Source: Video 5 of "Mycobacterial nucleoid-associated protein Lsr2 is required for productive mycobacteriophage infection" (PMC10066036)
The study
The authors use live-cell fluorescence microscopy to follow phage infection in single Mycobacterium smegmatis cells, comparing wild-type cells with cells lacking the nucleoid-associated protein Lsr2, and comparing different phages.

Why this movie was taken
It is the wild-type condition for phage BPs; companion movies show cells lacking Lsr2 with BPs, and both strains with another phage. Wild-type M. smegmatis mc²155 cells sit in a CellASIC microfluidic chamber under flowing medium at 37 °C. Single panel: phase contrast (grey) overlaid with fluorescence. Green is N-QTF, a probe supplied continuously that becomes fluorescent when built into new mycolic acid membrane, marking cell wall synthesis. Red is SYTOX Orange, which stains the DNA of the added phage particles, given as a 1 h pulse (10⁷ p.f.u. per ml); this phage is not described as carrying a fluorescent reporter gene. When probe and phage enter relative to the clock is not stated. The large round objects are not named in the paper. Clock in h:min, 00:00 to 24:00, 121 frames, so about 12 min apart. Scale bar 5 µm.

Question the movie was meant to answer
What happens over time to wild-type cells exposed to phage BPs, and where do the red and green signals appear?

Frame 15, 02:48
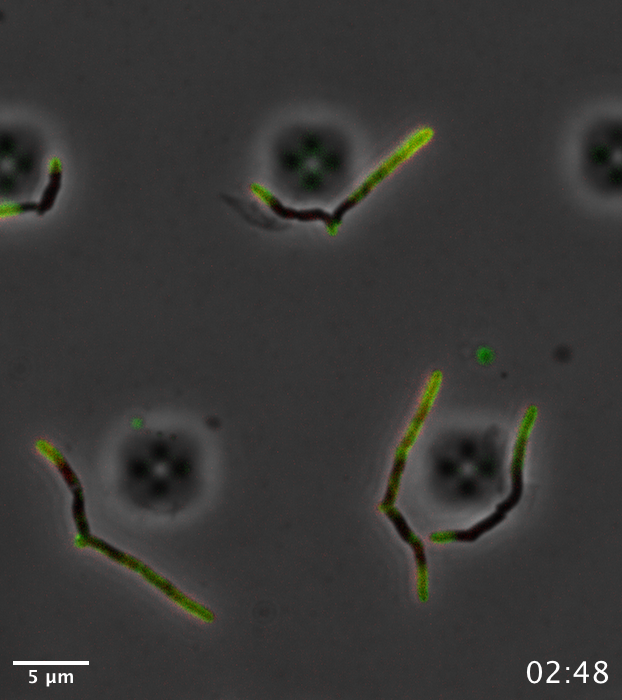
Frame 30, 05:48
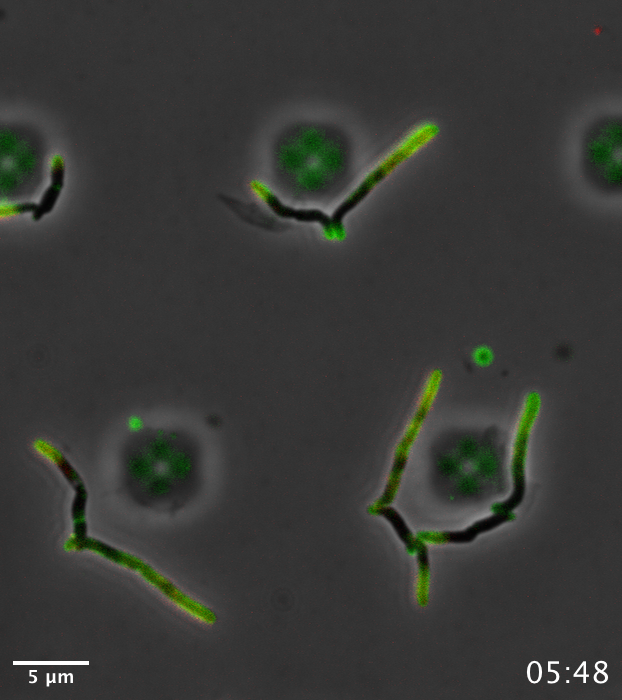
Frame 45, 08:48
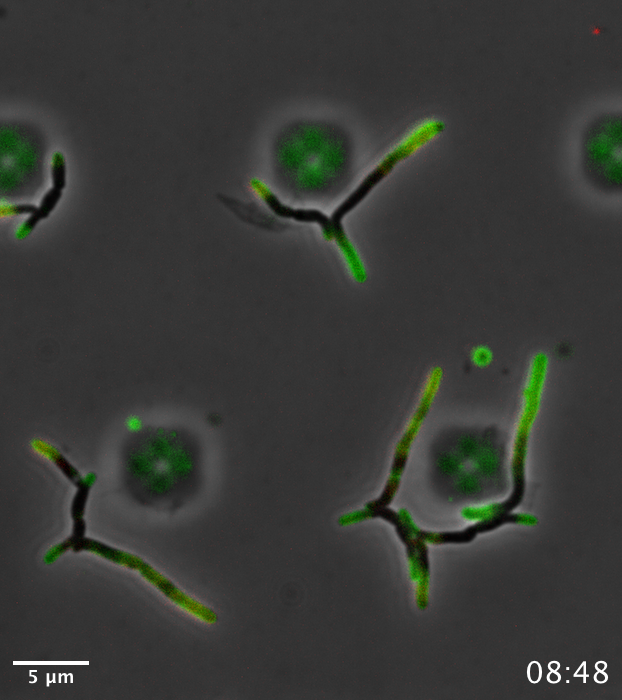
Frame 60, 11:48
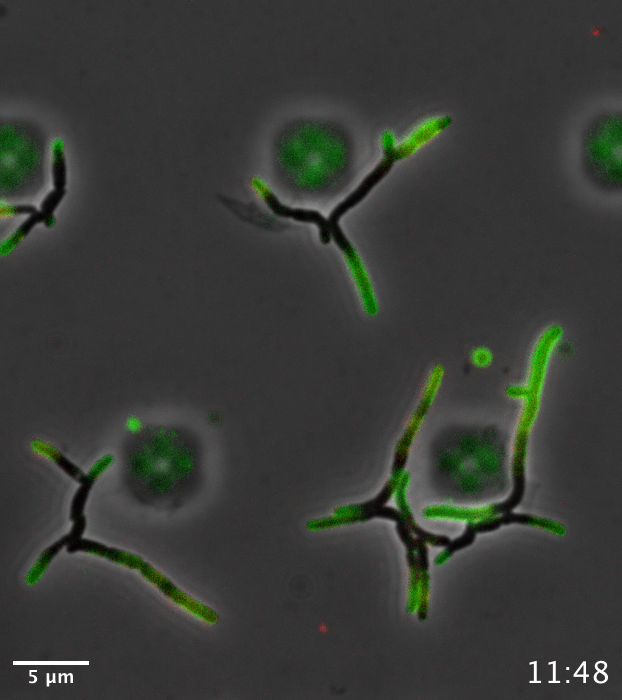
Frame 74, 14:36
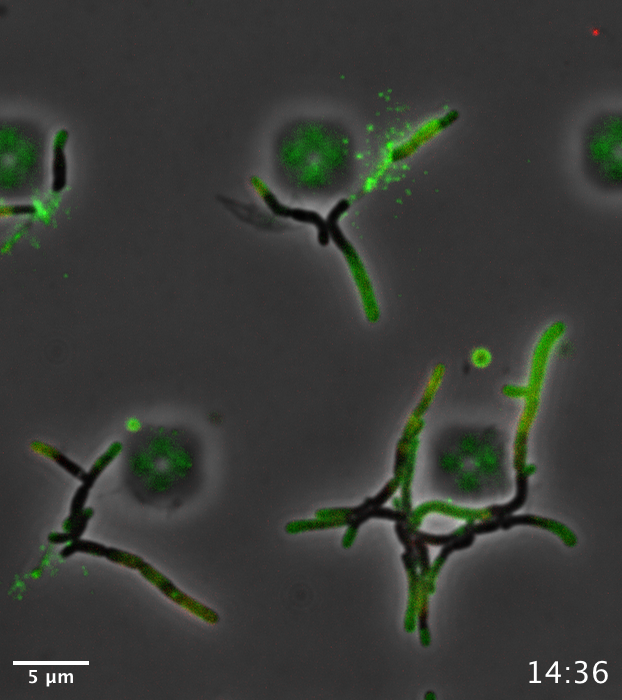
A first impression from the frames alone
Growth polarity inverts after the pulse: new poles lead and most old poles stall. Frames: from about 05:48 N-QTF-bright poles at joints extend by micrometres while most outer ends barely move, the curved cell excepted. Before the pulse the outer ends advanced. Known: old poles usually grow faster in mycobacteria. Inference: either the old poles were locally impaired, or the polar growth machinery moved to sites formed after the exposure.

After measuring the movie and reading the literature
After phage exposure, growth restarts mostly at joints
In one movie of rod-shaped bacteria given phage BPs, tip growth almost stopped within minutes, and hours later 7 of 9 outer tips were still nearly motionless while 7 newer tips at the joints between cells grew, though only one arm shows this switch within what looks like a single cell.

What is missing comes first. No movie opened has unexposed, buffer-only, dye-only or unstained-BPs cells; BPs carries no reporter; septa and Wag31 are unmarked. Cause and mechanism are therefore untested. The one mechanism test possible, whether bound red predicts which outer tips stall, was negative within outer tips. Source Fig. 5 was not opened.

Mycobacteria lengthen at their ends, the older end usually leading. Before the pulse, 6 of 6 measurable outer tips advanced at 0.58-1.18 µm/h. In frames 9-15, 9 of 9 moved only 0.06-0.27, and the one joint pole already growing stopped too. Slowing falls in frames 7-10 and red appears at 8-9, so at this sampling it cannot be placed after adsorption.

Recovery was uneven. In frames 30-45, 7 of 8 outer tips moved at most 0.16 µm/h and one moved 0.82; a further outer tip had recovered earlier, making 7 of 9 nearly still. Seven joint tips had a median of 0.60. They were chosen because they grew, and one joint stub stayed short. A pillar control and wall marks exclude drift.

Reversal within one cell rests on little: 1 of 6 arms shows a stalled outer end and a growing joint end on an apparently continuous body; 1 is two cells, 3 are unresolved, 1 does not stall. Arrested outer cells beside normal inner cells could explain much of the contrast.

Other movies support arrest more than uneven restart. In S4 (BPs, no Lsr2) 10 of 10 outer tips were at 0.25 µm/h or less in frames 9-15, but later 3 of 10 outer tips moved and only 1 of 3 joint tips was fast. In S11 (BPs, no probe) 4 of 9 tips never stopped. In S3 (another phage, no Lsr2) 2 of 11 followed outer tips grew through frame 45 and three reporter-positive tips stopped, although the group as a whole slowed. Probe plus stained phage is thus not always enough, but S3 is not a matched control, and dye or stock effects remain open.

The nearest paper opened reports new poles taking off at 0.61 µm/h after about 2.9 h. That accounts for the joint tips. What remains new is the general arrest and the outer tips that stay still. The source figures and passages opened do not report either, and six searches found none in print.

The observation stands for this movie; the inversion reading is partly supported; neither local damage nor moved machinery is shown. Dye-only and buffer-only pulses, unstained BPs and Wag31 imaging would decide.

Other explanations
1. Whole-cell arrest of outer cells plus ordinary new-end take-off in inner cells. For: lag 2.9 h and 0.61 µm/h are published values for normal new poles, matching the joint median 0.60; 1 of 6 arms has a gap. Against: the top-right arm, if it holds no hidden septum. Likelihood as main cause of the contrast: 0.45.
2. Local damage at old poles by attached phage. For: red is mostly higher at outer tips. Against: red at frame 12 versus later speed, rho -0.45, p = 0.17; at frame 15, rho -0.59, p = 0.056 (n = 11); within outer tips +0.24 (p = 0.57) and -0.12 (p = 0.78). Likelihood: 0.2.
3. Dye or another component of the BPs stock. For: diffuse red persists in S5 (67 at frame 15, 50 at frame 61). Against: S4 loses red (45 to 21) yet arrests too; stained phage was washed four times. Stocks may differ. Likelihood: 0.3.
4. Medium switch, pressure, light, or N-QTF together with phage. For: slowing begins at frames 7-10, not resolvably after adsorption; S11 without probe is milder; S3 also slows. Against: 2 S3 tips continue throughout. Likelihood: 0.2.
5. Drift or tracking artefact. Against: pillar control and fixed wall marks. Likelihood: 0.02.
Rivals overlap, so they do not sum to 1.

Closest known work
Nearest: PMC6978421 (passages opened). M. smegmatis new poles lag 2.9 ± 0.8 h at about 0.15 µm/h, then grow at about 0.61. Same: delayed take-off and rate of the joint tips. Left as new: general arrest at BPs exposure, and outer tips that stay nearly still while joint tips take off.
PMC7474061 (passages opened): single over-expressed phage genes give bulbous poles, branching, death of one daughter. Differs: no infection, no pole speeds in those passages.
PMC13155453 (passages opened): lag and polar swelling after a drug. Differs: no old/new pole choice in those passages.
PMC10066036 (source): binding at growing poles; no growth after exposure found in parts read.
PMC4729954, PMC7822825: abstracts only, not opened (phage shut-off in bulk RNA; inverted polarity in Sinorhizobium mutants).

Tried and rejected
Against my reading: bound red did not predict stalling within outer tips; S4 has 3 of 10 outer tips moving and only 1 of 3 joint tips fast; S11 has 4 of 9 tips not arrested; S3 tips also slow; the bottom-left arm is two cells and three arms are unresolved; two outer tips of the curved cell recover; one joint stub stays short.
Rejected: drift or tracking failure; inversion during the pulse, since the joint pole stopped too; reversal in every arm.
Mis-tracked seeds 'J BR down2' and 'J BR up' were excluded. In S3, 'f left' was lost at frame 13. In my first submission 'several' growing S3 tips was too strong: 3 of 11 were above 0.5 µm/h in frames 15-23 and 2 to frame 45. Six literature searches found no direct report.

